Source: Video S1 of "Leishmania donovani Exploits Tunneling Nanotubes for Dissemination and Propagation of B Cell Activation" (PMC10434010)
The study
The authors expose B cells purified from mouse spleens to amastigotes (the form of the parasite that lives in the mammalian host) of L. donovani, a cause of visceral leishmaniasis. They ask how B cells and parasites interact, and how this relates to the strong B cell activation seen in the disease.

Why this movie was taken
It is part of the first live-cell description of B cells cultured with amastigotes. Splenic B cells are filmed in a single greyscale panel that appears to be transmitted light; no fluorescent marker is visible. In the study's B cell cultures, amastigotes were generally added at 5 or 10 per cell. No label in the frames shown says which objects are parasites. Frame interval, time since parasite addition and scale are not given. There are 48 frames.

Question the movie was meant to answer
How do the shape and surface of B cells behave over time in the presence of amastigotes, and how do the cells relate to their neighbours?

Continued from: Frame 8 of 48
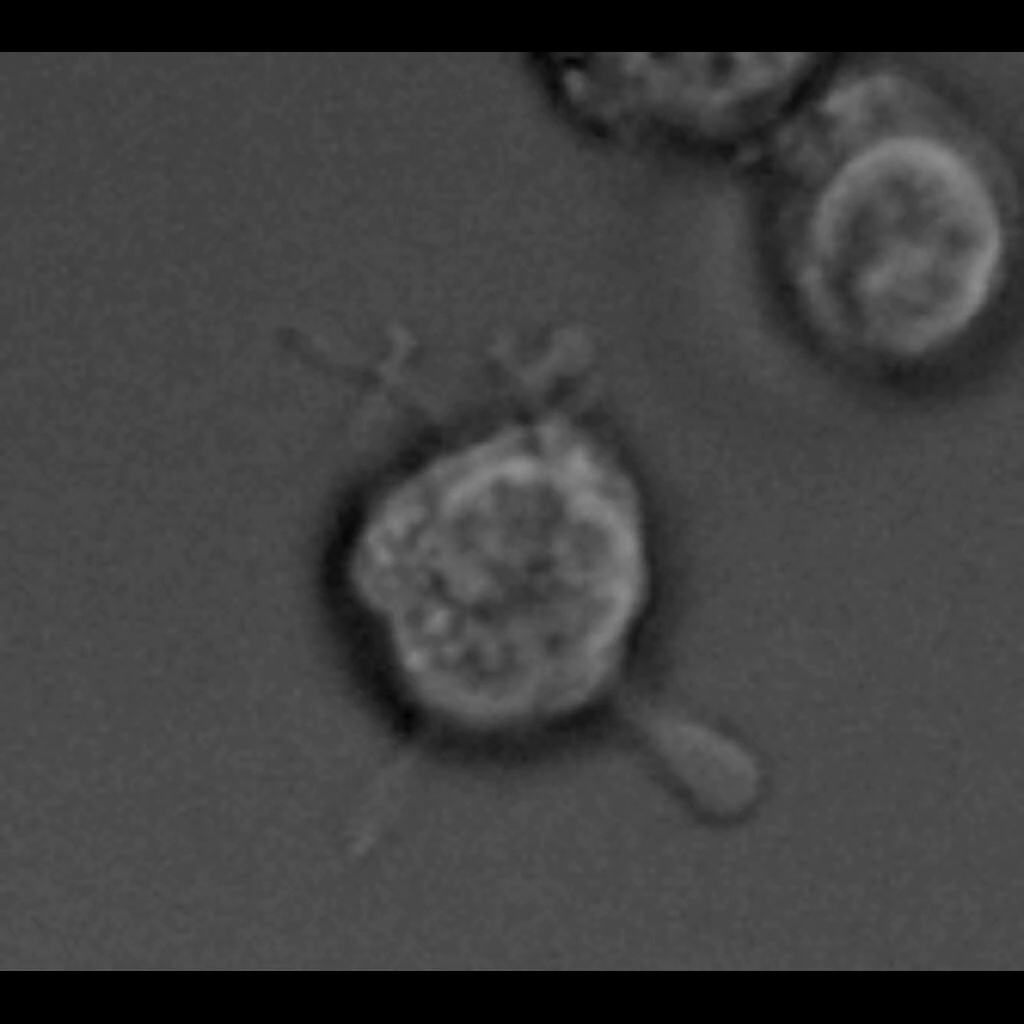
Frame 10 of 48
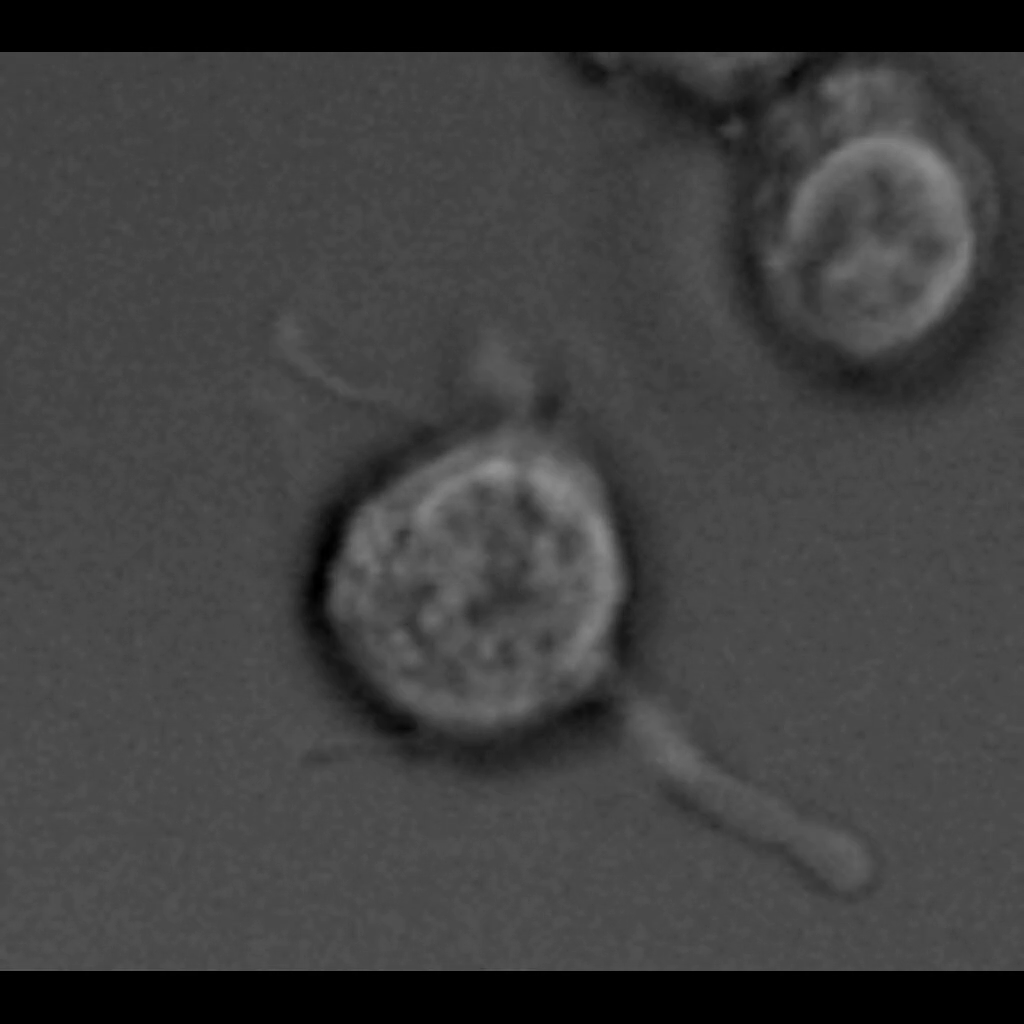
The central B cell now reaches out with a broad, finger-like protrusion at the site of the stalked body, the largest surface change so far. The teardrop first lengthens, with a small knob just beyond its tip, then becomes a narrower finger nearly one cell diameter long, ending in a slight swelling. This argues against my idea that the whole body might be a rigid amastigote, and favours a deformable, membrane-bound extension. Actin assembly or pressure-driven cytoplasmic flow could lengthen it. Thinning suggests redistributed contents, though a folded or tilted process swinging into focus could contribute. The terminal swelling could still be a bound particle.

The cell body recovers a smoother outline: the shoulder and indentation last through the intermediate frame, then disappear, so that cortical deformation was temporary. The thinner processes continue to bend and change.

The lower neighbour shifts in the same direction as the central cell, probably partly drift, and stays against the upper one. The new finger points away from both, so neighbour contact is not evidently guiding it.

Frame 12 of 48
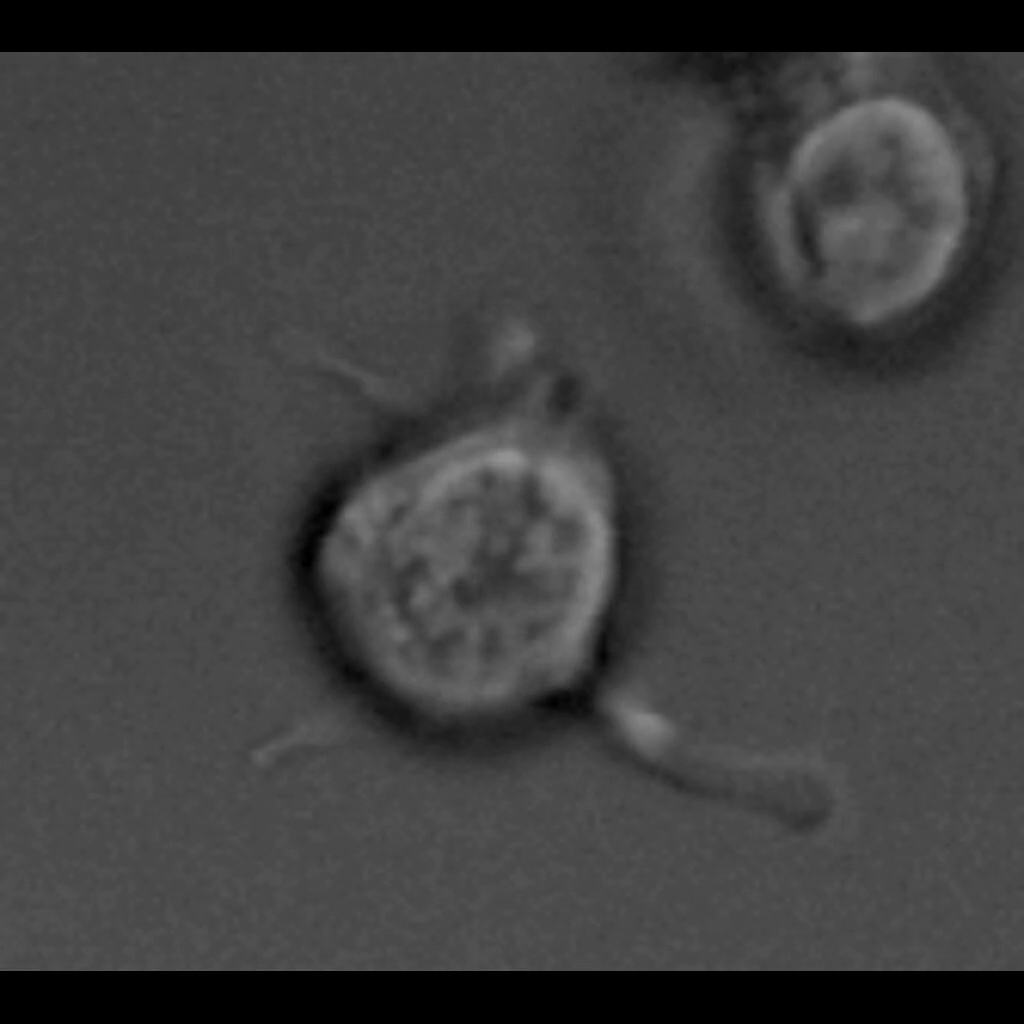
The central B cell keeps its long finger rather than pulling it straight back, so this extension outlasts many of the thinner processes. The finger stays rooted at the same site but sweeps and curves toward the neighbours' side, so it is flexible. It looks slightly shorter, and its outer half has changed contrast, which fits a tip tilting out of focus as well as partial retraction. A bright swelling has become distinct near its base. This could be cytoplasm or membrane gathered there, a bend seen partly end-on, or a bound particle.

The cell margin becomes angular again at the finger's base and beneath the processes facing the neighbours, perhaps because cortical tension is focused where protrusions are anchored. Those processes now show a bright and a dark tip, probably at different depths. The other thin ones bend and refocus.

The lower neighbour moves farther away, and its cleft sharpens into a slit beside the rounded region, supporting a lasting fold or nuclear edge. The upper neighbour has mostly left view, so their contact is harder to judge.

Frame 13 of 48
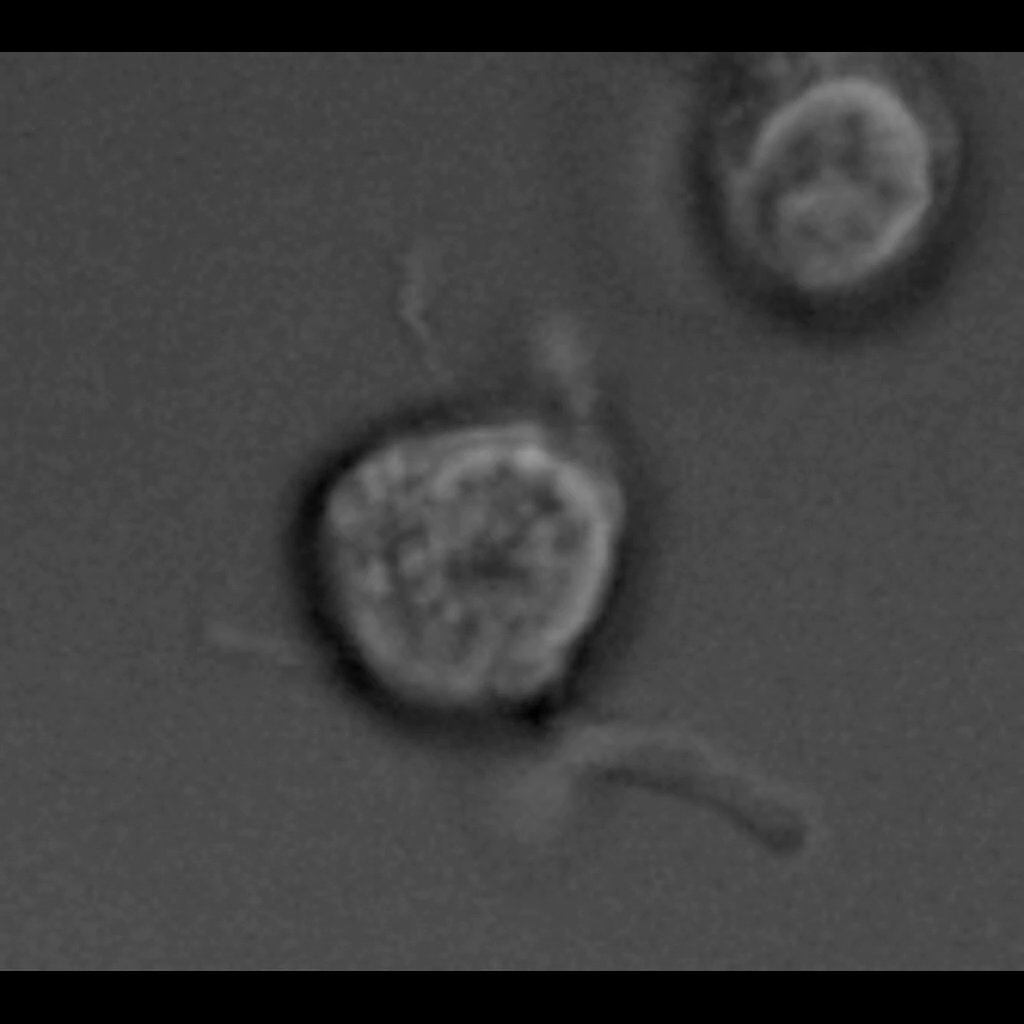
The central B cell probably turns slightly as a whole, carrying its protrusions with it. The thin upper process, the blurred one facing the neighbours, the lower flank process and the finger's base all shift the same way around the cell, a broader agreement than in the earlier turn I proposed. Their amounts differ, so individual pivoting still contributes.

The finger's outer end moves much less than its root would predict, and the finger bows into an arch. A flexible extension would bend like this if fluid drag or weak adhesion held back its tip. Its length is largely kept, so there is no clear retraction. The distinct swelling near its base is gone, leaving only a diffuse patch beside it, perhaps the same swelling out of focus; a firmly bound particle is neither shown nor excluded.

The cell margin rounds beneath the neighbour-facing processes, so that corner was temporary. The lower neighbour stops moving away, and its slit softens into a shaded border around a paler lobe, consistent with a folded nucleus or a focus change.

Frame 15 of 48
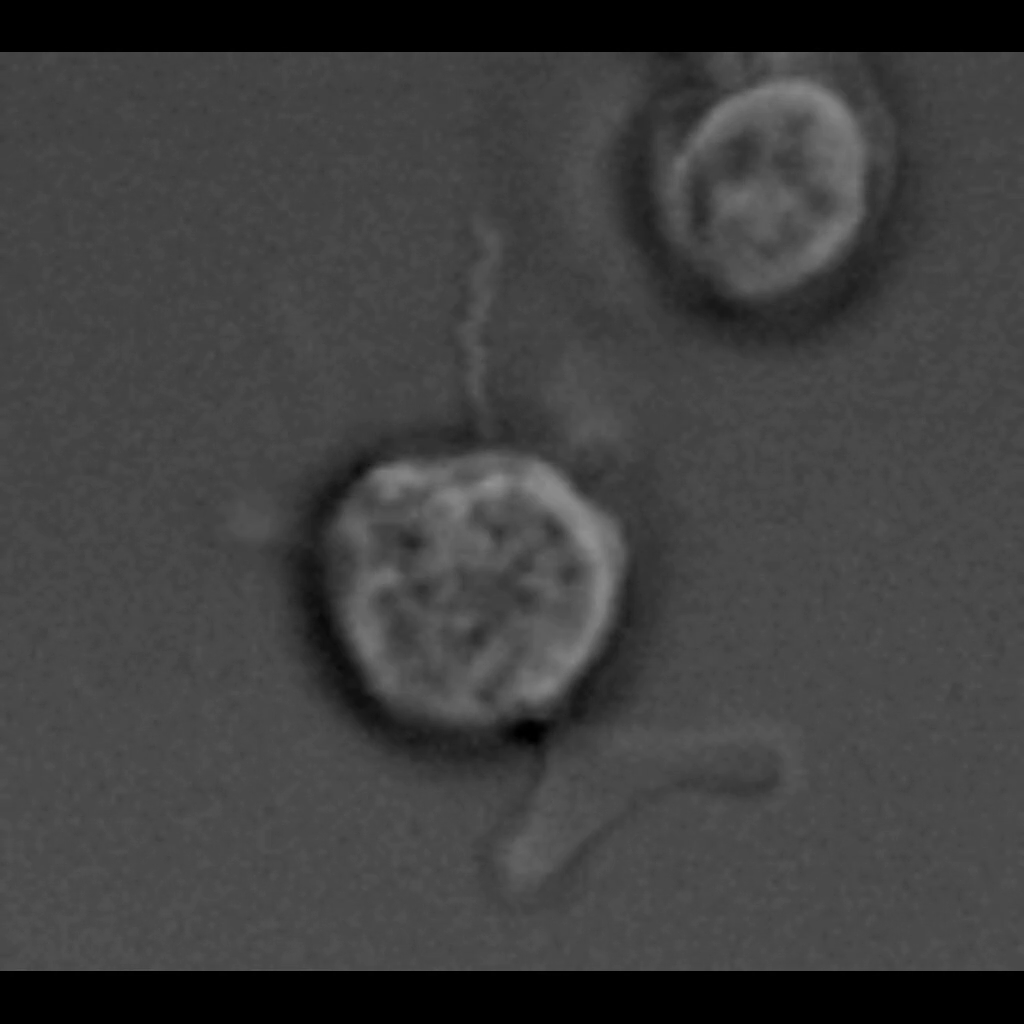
The central B cell's finger now has two blunt arms sharing one root, so the extension is more complex than a single finger. The diffuse patch beside its base sharpens and lengthens into a smooth second arm, continuous with the first. This revises my reading of it as a swelling or possible bound particle and favours a lobe of the same protrusion. Cytoplasm or membrane may be shifting between the arms, since the first looks shorter as the second emerges, or the second may have swung into focus. Actin-driven branching is also possible.

The cell probably keeps turning: the lower flank process, the neighbour-facing blur and the finger's root again shift the same way. The first arm straightens and swings in the opposite sense, so it moves on its own. The thin upper process swings toward the neighbours, then partly back, and becomes long and wavy, as a flexible filament would.

The lower neighbour reverses and comes slightly closer without visible contact.

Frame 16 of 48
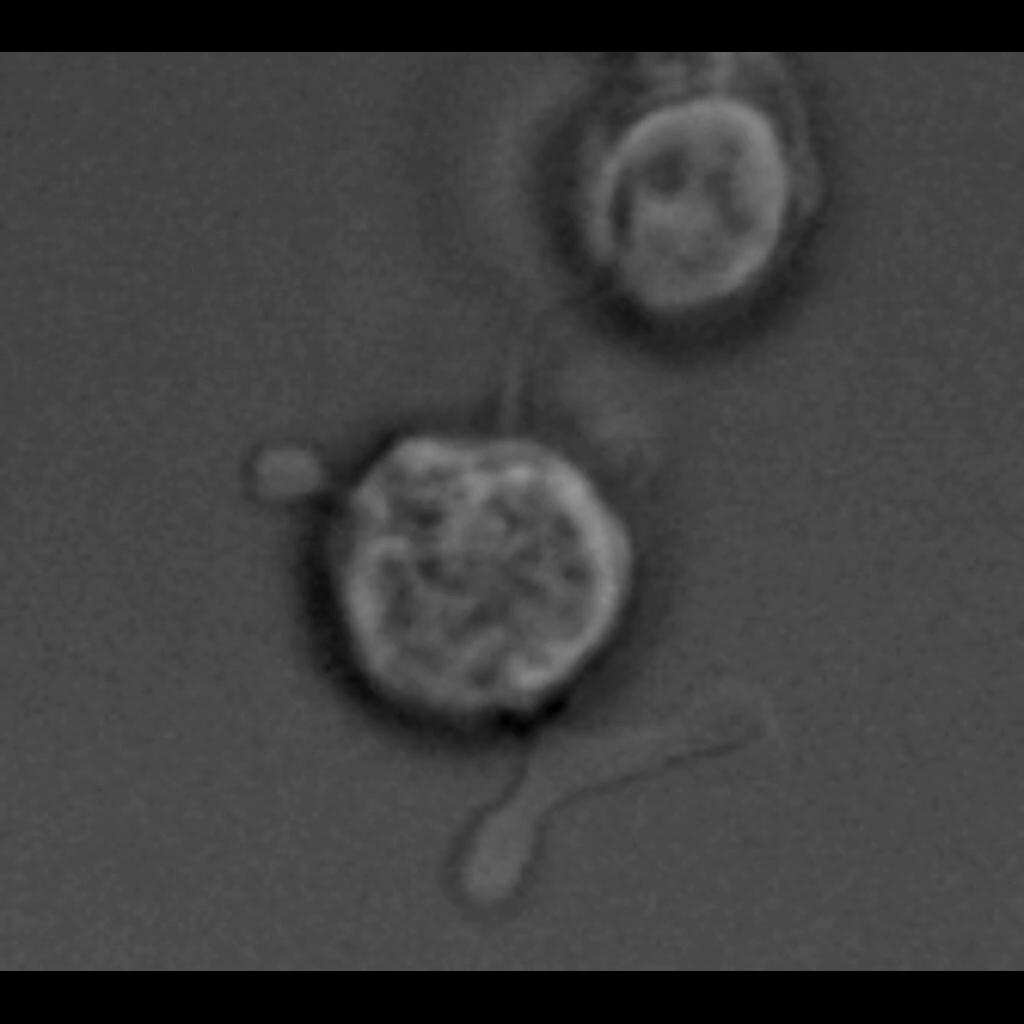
The central B cell carries a second bulb-tipped protrusion, so bulbous extensions are not unique to the forked finger. On the flank where there was only a blur, probably the old lower flank process, a smooth oval body now sits just off the margin beside a dark point that may be its neck. It has more likely rotated into focus than formed anew, since the upper process and the finger's root shift the same way around the cell. Its resemblance to the earlier stalked body favours a membrane bulb, but a bound amastigote is not excluded.

In the forked finger, the newer arm rounds into a club on a narrow neck while the other thins and its tip fades. Contents moving between the arms would fit, as would tilt.

The lower neighbour comes closer, and a faint line from its margin nearly meets the upper process. This could be that process bending to touch it, a filament of the neighbour's own, or chance overlap at different depths.

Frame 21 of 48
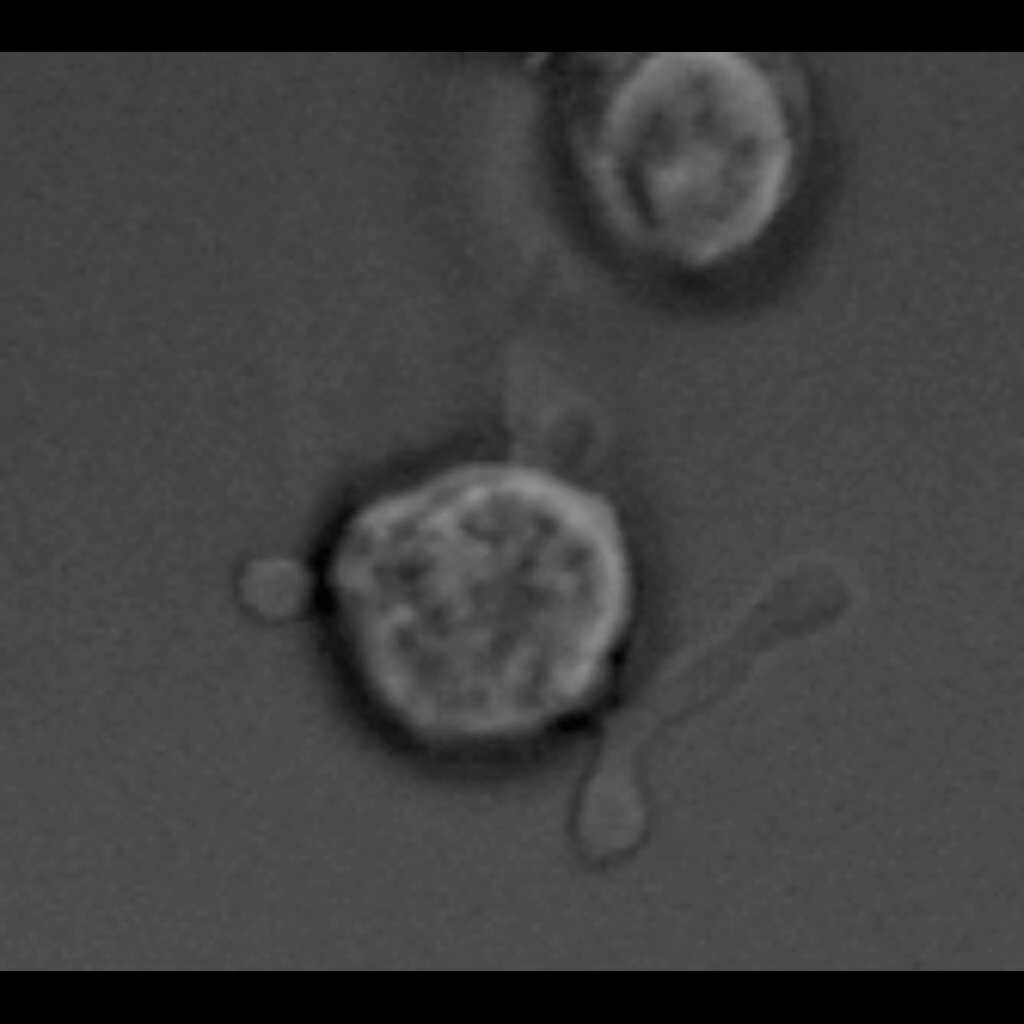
The central B cell reverses its turn: it now rotates slowly back, by roughly 25°, and carries its bulbous extensions with it. The flank bulb and the internal texture move by the same amount, and the finger's root and the neighbour-facing structure shift the same way. This agreement strengthens the case for whole-cell rotation, and the reversal suggests a weakly held cell that rocks.

The forked finger keeps both arms. The club-ended arm foreshortens and then looks like a detached ball, before its neck is seen again, so it probably tilted through focus rather than pinching off. The other arm swings back and forth, is briefly beaded, then regains a swollen tip, as a soft membrane tube with mobile contents might. The flank bulb rounds up but stays at its dark neck.

The upper filament swings free of the neighbour and then fades, so the possible contact did not last. A small dark oval emerges where the neighbour-facing blur lay; it could be another bulb or a bound amastigote. The lower neighbour moves away again.

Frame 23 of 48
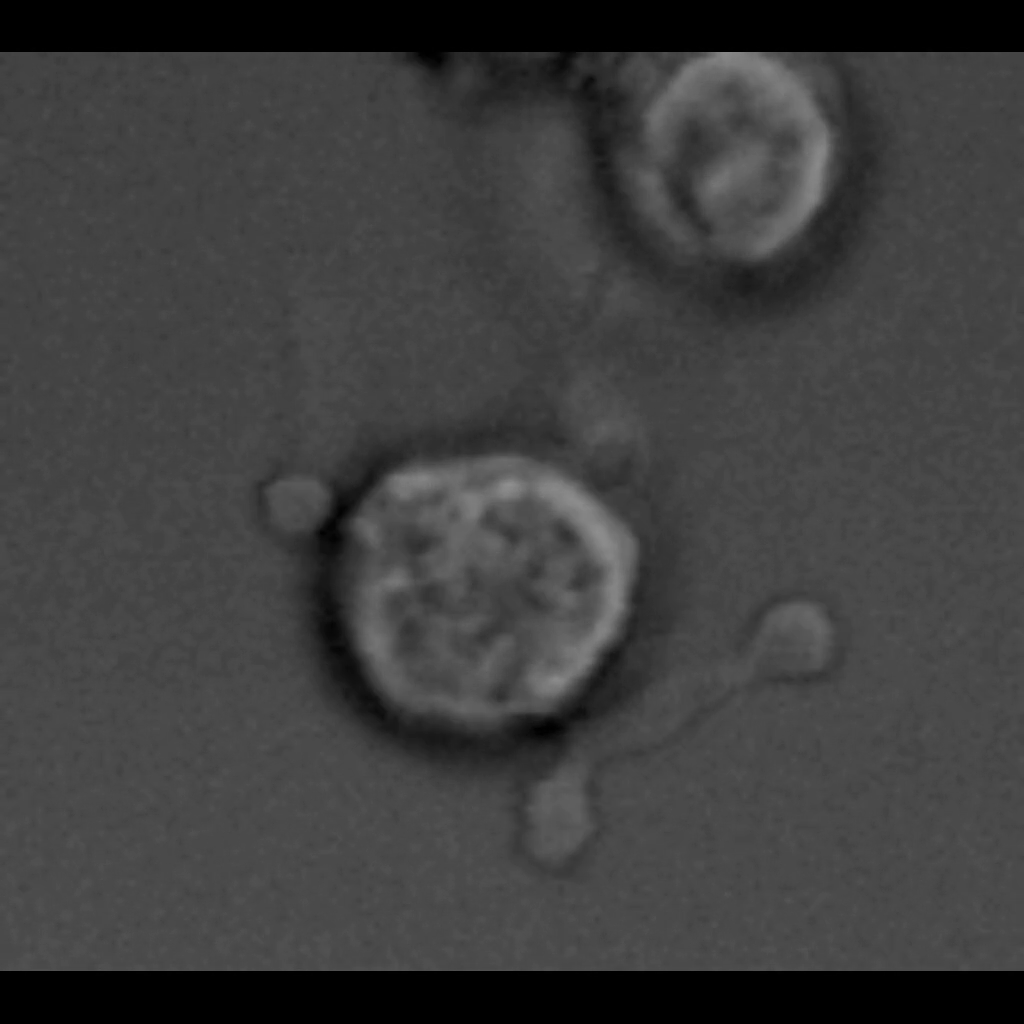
The central B cell's long arm changes from a broad tube with an elongated tip into a round bulb on a much thinner stalk. Membrane tension can round a soft membrane tube this way, with fluid draining from its shaft into the tip, cell or other arm. The bulb does not clearly enlarge, so flow into it is unproven. Its contrast also reverses, meaning a focus change could exaggerate the thinning. This shape change further weakens a rigid amastigote as the whole arm, though not a particle inside the bulb.

The cell reverses again, turning back by roughly 15–20° over two intervals, faster than the slow turn before it. The flank bulb, fork root, dark oval and internal texture move together while the long arm's tip lags, as drag on a flexible stalk would produce. Repeated reversals look like rocking about a weak attachment, whether driven by the cell or by fluid motion.

A wavy filament reappears briefly above the flank bulb, so the upper filament's earlier fading need not mean retraction. The lower neighbour moves farther away, its slit persisting; a faint streak between the cells does not establish contact.

